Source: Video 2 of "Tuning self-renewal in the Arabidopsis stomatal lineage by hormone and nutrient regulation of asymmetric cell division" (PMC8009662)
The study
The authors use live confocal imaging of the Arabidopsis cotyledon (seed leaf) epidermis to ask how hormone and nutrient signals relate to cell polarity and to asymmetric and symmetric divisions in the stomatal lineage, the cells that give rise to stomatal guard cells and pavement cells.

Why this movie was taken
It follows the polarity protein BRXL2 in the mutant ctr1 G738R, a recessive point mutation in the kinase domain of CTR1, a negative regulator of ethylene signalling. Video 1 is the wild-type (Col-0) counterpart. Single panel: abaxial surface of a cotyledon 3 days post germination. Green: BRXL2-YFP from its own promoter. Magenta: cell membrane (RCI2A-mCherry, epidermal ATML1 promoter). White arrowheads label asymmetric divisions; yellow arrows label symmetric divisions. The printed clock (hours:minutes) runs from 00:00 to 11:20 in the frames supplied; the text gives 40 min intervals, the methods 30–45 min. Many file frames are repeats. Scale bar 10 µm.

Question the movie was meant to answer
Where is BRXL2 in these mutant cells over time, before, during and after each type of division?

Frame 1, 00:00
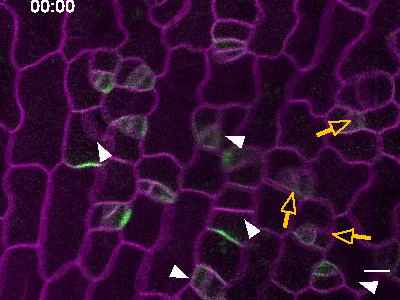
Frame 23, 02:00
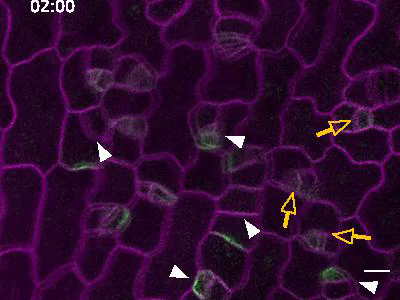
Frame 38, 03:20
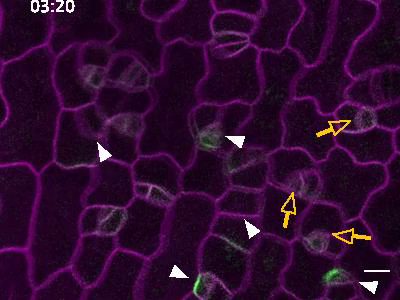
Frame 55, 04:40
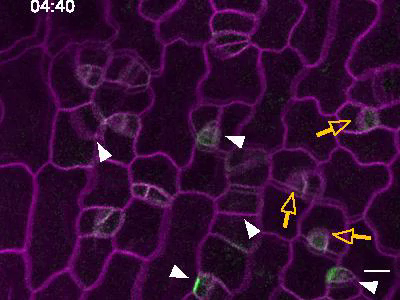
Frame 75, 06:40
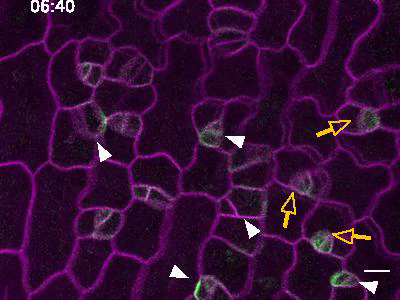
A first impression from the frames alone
Possible polarity handover: the large cell loses its far-face BRXL2 arc before or while its small neighbour's boundary gains one. Frames show a sharp BRXL2 arc at 00:00 in each large cell, on the face away from a small lineage cell. Both arcs fade stepwise to little by about 03:20-04:40. In the lower pair, the small cell concentrates BRXL2 on one side between 00:40 and 02:40, while the large cell's arc is falling. In the upper pair, a new arc appears beside the small cell from about 05:20, after the old one is nearly gone. It is established that the larger daughter inherits the crescent. Inference: renewed polarity in the small sister may be timed to clearance in the large one, by a shared cell-cycle clock, competition for scaffold or signalling. Two pairs, with sisterhood assumed from layout, could match by chance.

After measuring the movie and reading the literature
Old polarity patches fade; no timed handover shown
All eight polarity patches measured in a mutant and a normal seed leaf faded, four beside a small cell that gained a patch and four beside one that did not, and the delay between loss and gain varied by more than four hours, so the apparent handover is probably two known events overlapping.

A handover between sisters needs proof of sisterhood and a perturbation; neither can be obtained from these films, since the mother divisions happened before recording. What could be tested is timing, and it gave no support.

In the stomatal lineage an unequal division leaves a large cell, which inherits the BRXL2 crescent, and a small meristemoid, which may polarise again and divide unequally or become a guard mother cell. The first reader saw two large cells lose their crescents as small neighbours gained one. All four changes are real (2 of 2 pairs). Relative to the membrane marker, the large arcs fell from 1.18 to 0.28 and from 1.15 to about 0.2, while the small cells rose from 0.54 to 1.51 and from 0.23 to 0.79. A BRXL2-free wall stayed flat.

Across both movies I followed eight arcs bright at the start. All eight fell. Four had a small neighbour that gained a crescent, two in ctr1 and two in wild type; four did not, one in ctr1 and three in wild type. Loss is thus not sufficient for gain, and the pattern is not special to the mutant. The best non-gaining example stayed nearly uniform round its edge (p90/median at most 1.47, against peaks of 2.1-3.0 in gaining cells), although its overall signal rose. The other three non-gains were judged by eye.

In the four loss/gain pairs the lag from half-loss to half-gain was -0.8, +2.7, +1.8 and +3.6 h. Re-pairing losses with other cells' gains gave lags at least as uniform in 67% of arrangements. Against my reading, three of four gains did follow the loss, as a handover predicts, and four pairs have little power. But arcs picked for brightness at time zero can mostly only fall, and the arrowheads mark cells that go on to divide asymmetrically, so this order is expected anyway. One pair kept both crescents strong together for four time points.

The simplest account is two known schedules overlapping: decay of the inherited crescent, measured in the source paper, and polarisation of those small cells that will divide asymmetrically. The two wild-type gaining cells did then build a wall. Two uncertainties remain: the lower ctr1 cell shows a wall-like line at 0:00, and one wild-type arc may belong to the cell on its other side.

Sister coupling itself is published, for crescent persistence and sister fate and for division frequency. What is left is a lag in four pairs that shows no coupling. Interest is low.

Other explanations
1. Causal handover (clearance releases or signals to the sister). FOR: gain after loss in 3 of 4 pairs. AGAINST: the lower pair gained 0.8 h before half-loss with both crescents strong at 4 time points; 4 of 8 losses had no gain; mispairing is as good as pairing. About 0.06.
2. Shared clock from the same mother division, or loose permissive gate. FOR: 3 of 4 order; sister coupling is published. AGAINST: lags span 4.4 h; mother divisions not filmed, so not testable. About 0.14.
3. Focus, bleaching, tilt. FOR: oblique walls, upper-left softening. AGAINST: flat control wall, opposite changes within a field. About 0.02 for the whole pattern.
4. Cells not sisters, or the arc belongs to another neighbour. Cannot be excluded for any pair; the Col-0 right arc is the weakest. About 0.08 as the main explanation.
Selection adds to the best explanation: arcs bright at 0:00 can mostly only fall, and arrowheads mark cells that divide asymmetrically, which the paper says polarise first. This alone can give loss-before-gain in 3 of 4.

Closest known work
Nearest: PMC8009662 (source, opened). Same reporter and movies; SLGC crescent decay and its correlation with sister behaviour. Left over: only the pairwise loss-to-gain lag, measured here in four pairs and showing no coupling.
PMC8512303 (opened): sister divisions are coordinated through post-division BASL and EPF2; also documents crescents before and after ACD. Differs: division frequencies, not crescent onset times.
PMC10881030 (opened, passages): meristemoids switch from asymmetric to symmetric division at a size threshold; uses BRXL2 and ctr1. A cell-autonomous reason for only some small cells to repolarise; no sister crescent timing in the passages read.
PMC10328556 (opened, passages): BRXL2/BASL domain precedes ACD and is inherited by the SLGC; differs: microtubules and inheritance.
PMC6109230 (abstract only): ectopic BASL and tissue polarity; not timing.
Robinson et al. (cell polarity switching) appears only as a reference in PMC10881030 and was not opened.

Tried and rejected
Bleaching and whole-field focus: rejected as the cause. Interior signal moving to the lower small wall: interior constant while wall plus interior sum rose 718 to 1444. Pair-specific timing by re-pairing: not found, n=4, low power. Persistence after division: not measurable.
Method limits: lines and rings hand-placed; the Col-0 right, top, left and mid large-arc lines leave the curved wall at some times (overlays), so late values are approximate. The Col-0 top arc was followed only to 6:40 and still read 0.46. The a check crop of that cell was misplaced and repeated in a check. The half-maximum BPI-like index was unreliable in dim cells (0.05 at 0:00 in a gaining cell; 0.10-0.38 throughout in the upper cell) so p90/median was used. The upper small-cell ring partly follows an oblique inner wall and touches a bright neighbour, and its baseline p90/median was already 1.4-1.7.

